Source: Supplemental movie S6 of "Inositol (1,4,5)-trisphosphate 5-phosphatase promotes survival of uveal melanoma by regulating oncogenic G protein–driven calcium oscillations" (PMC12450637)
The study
The authors work with human uveal melanoma cell lines, some driven by a constitutively active G protein alpha-subunit (GNAQ or GNA11) and one by mutant BRAF. They film calcium in single living cells and test how G protein signalling, INPP5A and calcium outside the cell affect it.

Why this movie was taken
It is the test without extracellular calcium. The cells are MP46 (GNAQ-Q209L), loaded with Oregon Green 488-BAPTA-1 AM, a dye that gets brighter when cytoplasmic calcium rises, and imaged in DPBS containing no calcium (with GlutaMAX and pyruvate). The figure legend says cells were placed in calcium-free medium for 1 h. One panel, greyscale, single widefield channel, 10X objective, room temperature. The methods give one image every 10 s; some frames in the file are repeats, so file frames may not each be 10 s apart. No clock or scale bar is visible in the first and last frames.

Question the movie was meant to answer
How does cytoplasmic calcium in individual MP46 cells behave over time when there is no calcium in the medium?

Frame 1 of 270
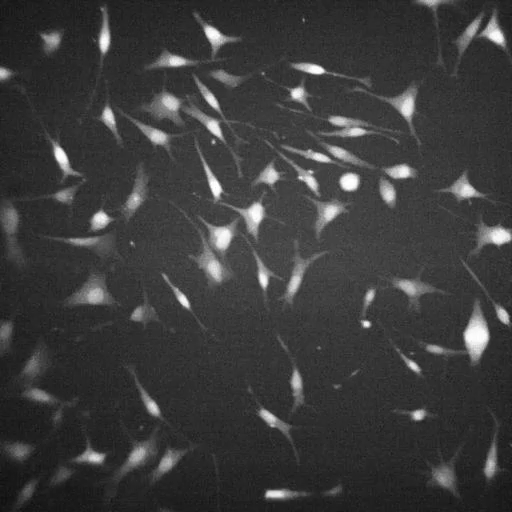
These MP46 uveal melanoma cells carry GNAQ-Q209L, a Gαq that hydrolyses GTP poorly and so keeps signalling to phospholipase Cβ without a ligand. From other work, that enzyme cleaves PIP2 into diacylglycerol and IP3, and IP3 opens receptor channels on the ER that release calcium into the cytoplasm. INPP5A limits the signal by dephosphorylating IP3, while SERCA pumps calcium back into the ER and plasma membrane pumps export it. Exported calcium is normally replaced from outside, partly through STIM/Orai channels that open when the ER empties. With no calcium in the medium that replacement is lost, so any sustained activity would have to come from internal stores, and should fade if each release loses some calcium from the cell.

At this moment the cells are well spread, mostly spindle-shaped or stellate with long thin processes, and they retain the dye, which argues for intact membranes; a few are rounded. Oregon Green BAPTA-1 is brightest over the cell bodies, where cells are thickest, and differs widely between cells. Because this dye is not ratiometric, those differences may reflect loading and thickness as much as calcium. One frame cannot show whether any cell is mid-spike; only each cell's change against its own baseline will.

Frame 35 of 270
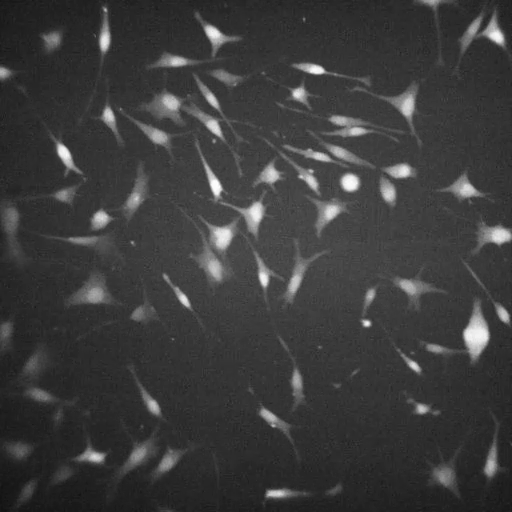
No MP46 cell fires a calcium transient in this interval: each keeps close to its own starting Oregon Green BAPTA-1 level, with no soma flaring and recovering, and neighbours show no wave or shared rise. GNAQ-Q209L should still be driving IP3 production, so poorly filled ER stores are one possible reason, and IP3 receptors desensitised by chronic signalling another. But silence this early says little: MP46 cells in the companion movie S3, where calcium removal is not mentioned, are almost as quiet over the same opening minutes. Nearly all cells dim smoothly, by about a tenth, which fits bleaching or dye loss at least as well as falling calcium.

The cells are not inert, though. A small cell in the sparse lower right shifts its body and remodels its thin processes into short, knobbly ones, and a spindle cell at the left edge of the group shifts its soma slightly sideways while its forked end re-forms. Their cytoskeleton therefore still works without visible calcium spikes, which argues against general cell death as the reason for the silence.

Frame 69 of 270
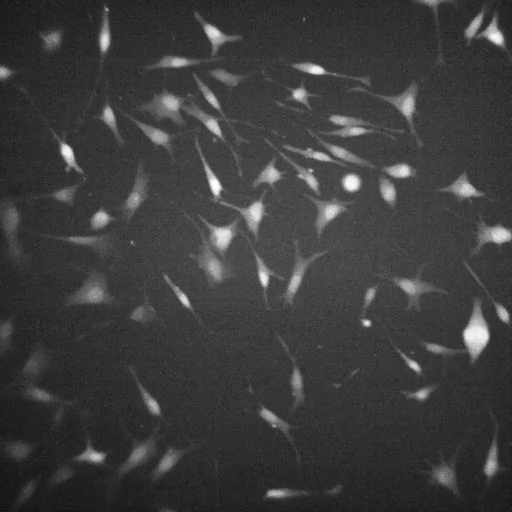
The MP46 population stays without detectable calcium spiking: each soma holds its own Oregon Green BAPTA-1 level through this interval, apart from smooth dimming to about four fifths of the start, and no neighbours brighten together. The longer silence fits poorly filled ER stores or desensitised IP3 receptors, but cannot yet be credited to the missing calcium, since MP46 cells in movie S3 are also silent at this stage.

Motility continues. The small cell in the sparse lower right stays nearly in place at first, then moves about one soma width toward the spindle cell above it, mostly in the last third of the interval, as its knobbly processes become smoother and tapered. A spindle cell at the upper right pulls in most of its long trailing process within a couple of minutes and becomes compact. In other migrating cells, actomyosin contraction and adhesion release drive such retraction, often helped by calcium. Here it proceeds without a visible whole-cell rise, though local signals in thin processes could go undetected.

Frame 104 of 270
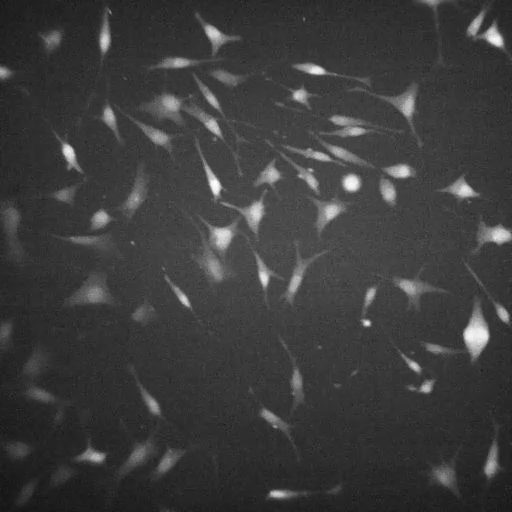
One MP46 cell now fires a whole-cell calcium transient. It is the narrow cell below the centre right of the group whose process runs down to a small bright round body. Midway through the interval its soma brightens by about 40% within roughly 30 s, its process rises with it, and about half the gain is lost over the next 40 s, leaving a plateau some 15% above the earlier level. The cell keeps its shape and neither the round body nor the nearest stellate cell changes, so this is not thickening or a focus shift. A burst of IP3-driven ER release, then cleared by SERCA and export pumps, is the likeliest cause. Without calcium outside it probably drew on internal stores, so at least this cell still has releasable calcium and working release channels, although injury or trace calcium entry is possible.

The rise does not spread, and all other somata only dim. By this stage many MP46 cells in movie S3 are firing, so the surrounding silence begins to carry weight.

The small lower-right cell advances about another soma width toward the spindle cell above it early on, rounding up and leaving a short, knobbly process behind. It then stalls and slips partly back, perhaps because its adhesion is too weak to hold the gain.

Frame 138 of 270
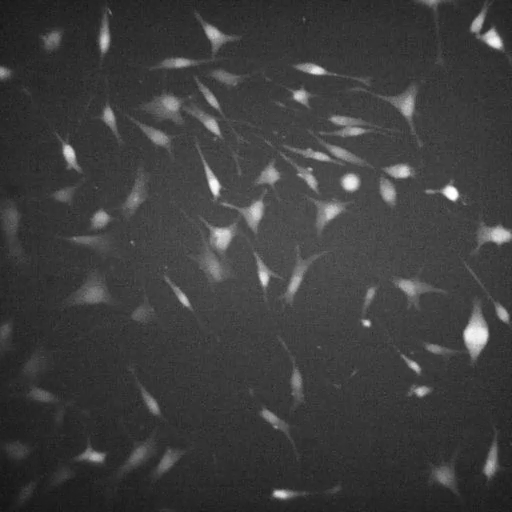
One stellate MP46 cell at the right of the group contracts into a compact soma over the first two thirds of this interval, then holds that form. It draws in its broad arms, shifts about a soma width toward the rest of the group, and leaves a thin process ahead and fine strands behind, as expected when the actomyosin cortex pulls against adhesions that release unevenly. Calcium-free medium may weaken adhesion, but because most neighbours stay spread, a cell-specific trigger such as early mitotic rounding or injury is also possible.

Its Oregon Green BAPTA-1 signal rises by about a fifth at its brightest point as it rounds and stays high. The light summed over the whole cell does not rise and drops slightly, so the same dye gathered into a thicker soma is enough to explain it, although its centre saturates and a modest sustained calcium rise cannot be excluded.

The narrow cell that fired earlier ends its transient: the soma fades steadily, its process stays raised longer, and both then fall, the soma ending about a fifth below its pre-firing level. Calcium clearance explains the return; the further drop may be dye loss or a slight shape change. It does not fire again, and no other cell joins it. The bottom-edge cell shortens and brightens slightly.

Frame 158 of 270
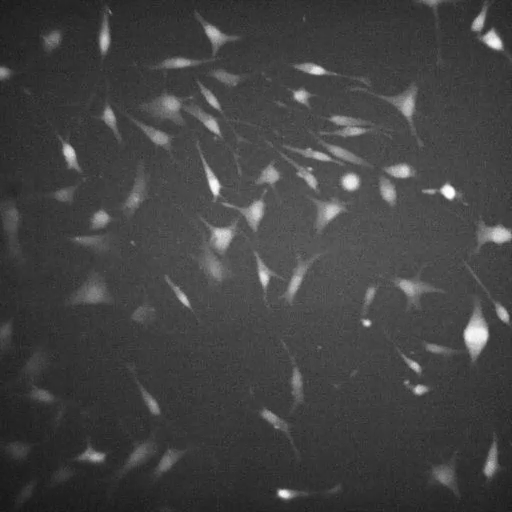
The MP46 cells show no new calcium transient: most somata dim slowly while the medium around them brightens a little, as if dye is leaking out and not only bleaching. The contracted cell at the right of the group keeps its bright, compact soma and creeps slightly leftward, with fine strands still trailing behind. Its steady signal fits dye concentrated by rounding better than a release spike that SERCA would clear, though a lasting calcium rise remains possible. It has neither divided nor spread again, so the cause of its rounding is still open.

The cell at the bottom edge follows a similar course more slowly. Its soma shortens toward its long process, and its brightest part gains about a tenth while the light from the whole cell falls, so thickening again accounts for the brightening.

The small lower-right cell stays in place for most of the interval, then at the end pushes out a short, knobbed protrusion on its upper left side. Local cortical weakening under actomyosin pressure could produce such a bleb-like knob, but a remodelled process tip would look similar.

The spindle near the lower-right corner shows a shorter visible process. Weakened adhesion would fit, but fading dye could also hide a thin tip.

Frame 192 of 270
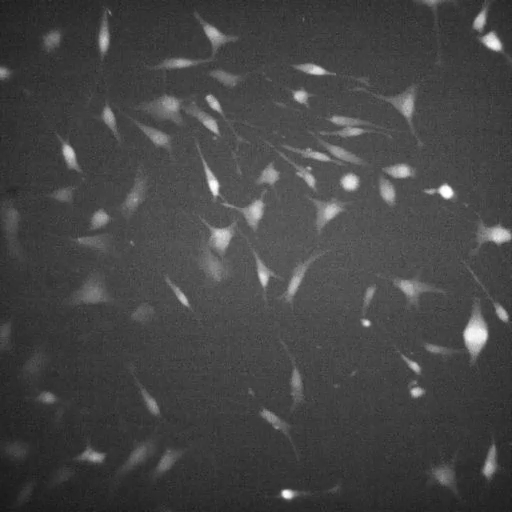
The MP46 cells still show no calcium transient, but more of them are now contracting. A spindle cell in the upper part of the group draws in its tapered upper-left end during the first half of the interval, leaving a blunt, compact soma on a long opposite process. Its Oregon Green BAPTA-1 signal rises modestly as it shortens and does not recover.

A dim cell at the lower left contracts more strongly: its elongated soma gathers into a small compact body over most of the interval, and its brightest part gains about 40%. In both cells the light summed over the whole cell does not increase, so dye packed into a thicker soma explains the brightening without a calcium release, though a small sustained rise could hide in it.

The bottom-edge cell slides its soma slightly toward its long process, leaving a faint strand behind. The previously contracted cell keeps its bright soma while its rear strands thin or detach. This one-sided release fits actomyosin tension on adhesions probably weakened by low calcium, although most neighbours stay spread.

The small lower-right cell rounds up, its knob persisting as a curled stub, which favours a remodelled process over a brief bleb.

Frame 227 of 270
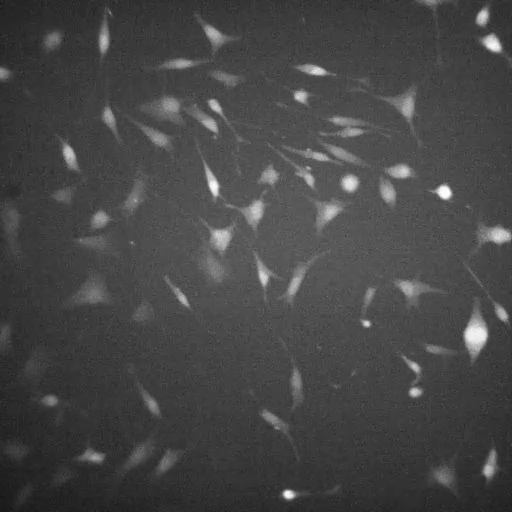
The MP46 cells still show no new calcium transient: most somata dim slowly, and the compact ones hold their level, so the silence extends while contraction continues. Over the same stage many MP46 cells in movie S3 keep firing, which makes loss of calcium entry a more convincing reason for the quiet.

The small lower-right cell stays nearly in place beneath the spindle cell, whose long upper process persists. Late in the interval, a thin curved link appears between that spindle's lower end and the small cell. It could be a new spindle protrusion or the small cell's stub reaching up. The two may only overlap: cadherin adhesion needs extracellular calcium, so a firm junction is unlikely. Neither cell flares as they meet.

The previously contracted cell shortens its leading process by about half and creeps slightly toward it, which fits actomyosin pulling on a remaining front attachment. It still has not divided or respread, but it has been compact for only about 10 minutes, too short to rule out mitotic rounding. One cell at the upper right also rounds up, and the spindle near the lower-right corner shortens its upper process, consistent with gradually weakening adhesion, though most neighbours remain spread.

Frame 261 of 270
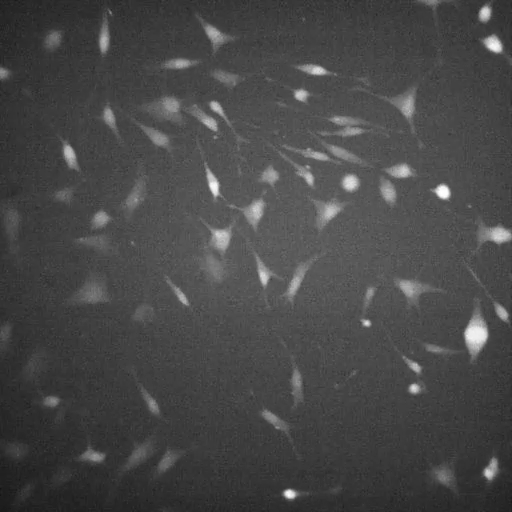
The MP46 cells stay without a further calcium transient almost to the end of the recording, although MP46 cells in movie S3 fire repeatedly at this stage. The silence fits GNAQ-Q209L being unable to sustain large release cycles without calcium entry, but separate recordings without restoring calcium cannot prove that calcium removal caused it.

The link between the spindle cell and the small lower-right cell fails around mid-interval. It thins, detaches from the spindle's lower end and collapses into a curl beside the small cell, which creeps slightly upward. Because the remnant stays with the small cell, the link was more likely its own stub than a spindle protrusion, and any attachment was weak. The spindle itself barely changes, keeping its long upper process.

The spindle cell near the lower-right corner draws in its upper end and takes on a pinched, two-lobed outline. Its brightest part gains about 15% while its total light stays level, as dye packed into a thicker soma would do; whether the second lobe is a folded arm, a bleb or an early cleavage is not clear. The contracted cell creeps slightly further toward its short front stub. Neither flares and recovers, so contraction continues without a detectable calcium spike.

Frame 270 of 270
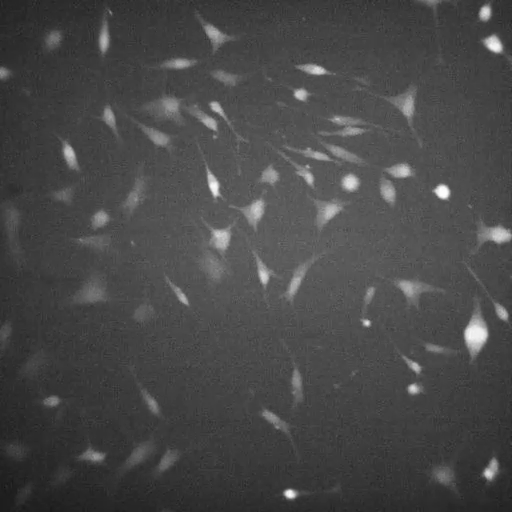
The MP46 cells change little over this last minute and finish without another calcium transient: each soma holds its Oregon Green BAPTA-1 level, and no neighbours brighten together. The population ends calcium-quiet, with only the one narrow cell having fired, although GNAQ-Q209L should still favour IP3 production. Stores left unreplenished without calcium entry remain the likeliest explanation. Desensitised IP3 receptors are not excluded, but that single transient shows that at least one cell could still release. Transients of the length seen in movie S3, about 50 s, would span several images here and should not be missed; very brief, weak or local ones could be.

The contracted cell at the right of the group loses most of its remaining short front stub and becomes nearly round, probably as cortical actomyosin tension overcomes its last front adhesion. It neither flares nor dims abruptly, so it shows no sign of dye loss through a ruptured membrane.

The stellate cell at the lower right of the group keeps its arms and its thin upper-left process. Contraction is thus not universal: some cells hold their attachments to the end in the same medium.

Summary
In these MP46 cells, GNAQ-Q209L should keep phospholipase Cβ making IP3, which opens ER calcium channels; GNAQ/11-mutant lines do make high levels of IP3 [PMC10965444]. INPP5A removes IP3, while pumps refill the ER or export calcium. Without extracellular calcium, exported ions cannot be replaced, so the stores probably run down; the movie does not measure IP3 or store content.

The file's 270 frames hold about 180 different images, so it covers about 30 min at 10 s per image. Of 66 somata followed, one fired a clear whole-cell Oregon Green BAPTA-1 transient, the narrow cell below the centre right of the group: up about 40% between frames 81 and 86, on a raised plateau past 104, and over by about 130. No wave crossed neighbours. The typical cell dimmed smoothly to about half while the medium brightened, which suggests dye leak, with bleaching possible too.

Shape kept changing. A small lower-right cell migrated between frames 57 and 90. A stellate cell at the right of the group contracted between 104 and 132 and was nearly round by 270. The bottom-edge, upper-group and lower-left cells contracted at various times up to 192, and a spindle near the lower-right corner by 261. Actomyosin tension on adhesions weakened by low calcium is a probable cause, although many cells stayed spread.

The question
Without calcium in the medium, cytoplasmic calcium in individual MP46 cells looks nearly flat: somata dim smoothly, with no repeated spiking and no shared rise. The exception is the single transient that starts at frames 81–86. Cells that brighten as they contract (right of the group, 104–138; bottom edge, 104–192; lower left, 158–192; lower-right corner, 227–261) show no increase in light summed over the whole cell, so thickening is enough to explain them.

The companion movie S3, of MP46 cells with no calcium removal mentioned, is the useful comparison. The same measure finds 120 transients in 51 of 117 somata, typically about 50 s long, so spikes of that kind would not be missed here. S3 is itself almost silent until after frame 69, so only the later silence is informative.

The movie therefore supports calcium entry being needed for sustained spiking. It remains one recording of each kind, without calcium being restored; weak, brief or local signals could be missed, the dye is not ratiometric, and a slow fall in calcium cannot be told from dye loss.

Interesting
First, one narrow cell fires once while its neighbours stay flat. It probably kept enough stored calcium for a single release and could not refill. In carp retinal horizontal cells in calcium-free medium, caffeine likewise evokes one or two transients and then none until calcium returns [PMC4053414]. I am confident of the rise, less of its source: injury or trace calcium could contribute. Emptying stores with thapsigargin at different times, adding EGTA, and restoring calcium would test this.

Second, cells retract and round one by one, while neighbours stay spread. This could reflect differences in divalent-dependent adhesion or contractility, mitotic entry, or stress from the medium or illumination. The shape change is certain, its cause is not. Restoring calcium, inhibiting myosin II or ROCK, and filming unilluminated controls would separate these. A ratiometric indicator would show whether any lasting calcium rise hides in the brightening of the contracted cells, one of which saturates.

Third, the small lower-right cell migrates, and a thin link to the spindle above it, visible at 227, fails by 261. Motility may thus not need whole-cell spikes, though local calcium signals could suffice. I am confident it moves, but unsure the link was adhesive. Faster, higher-magnification imaging with a membrane marker and BAPTA-AM buffering would test both.

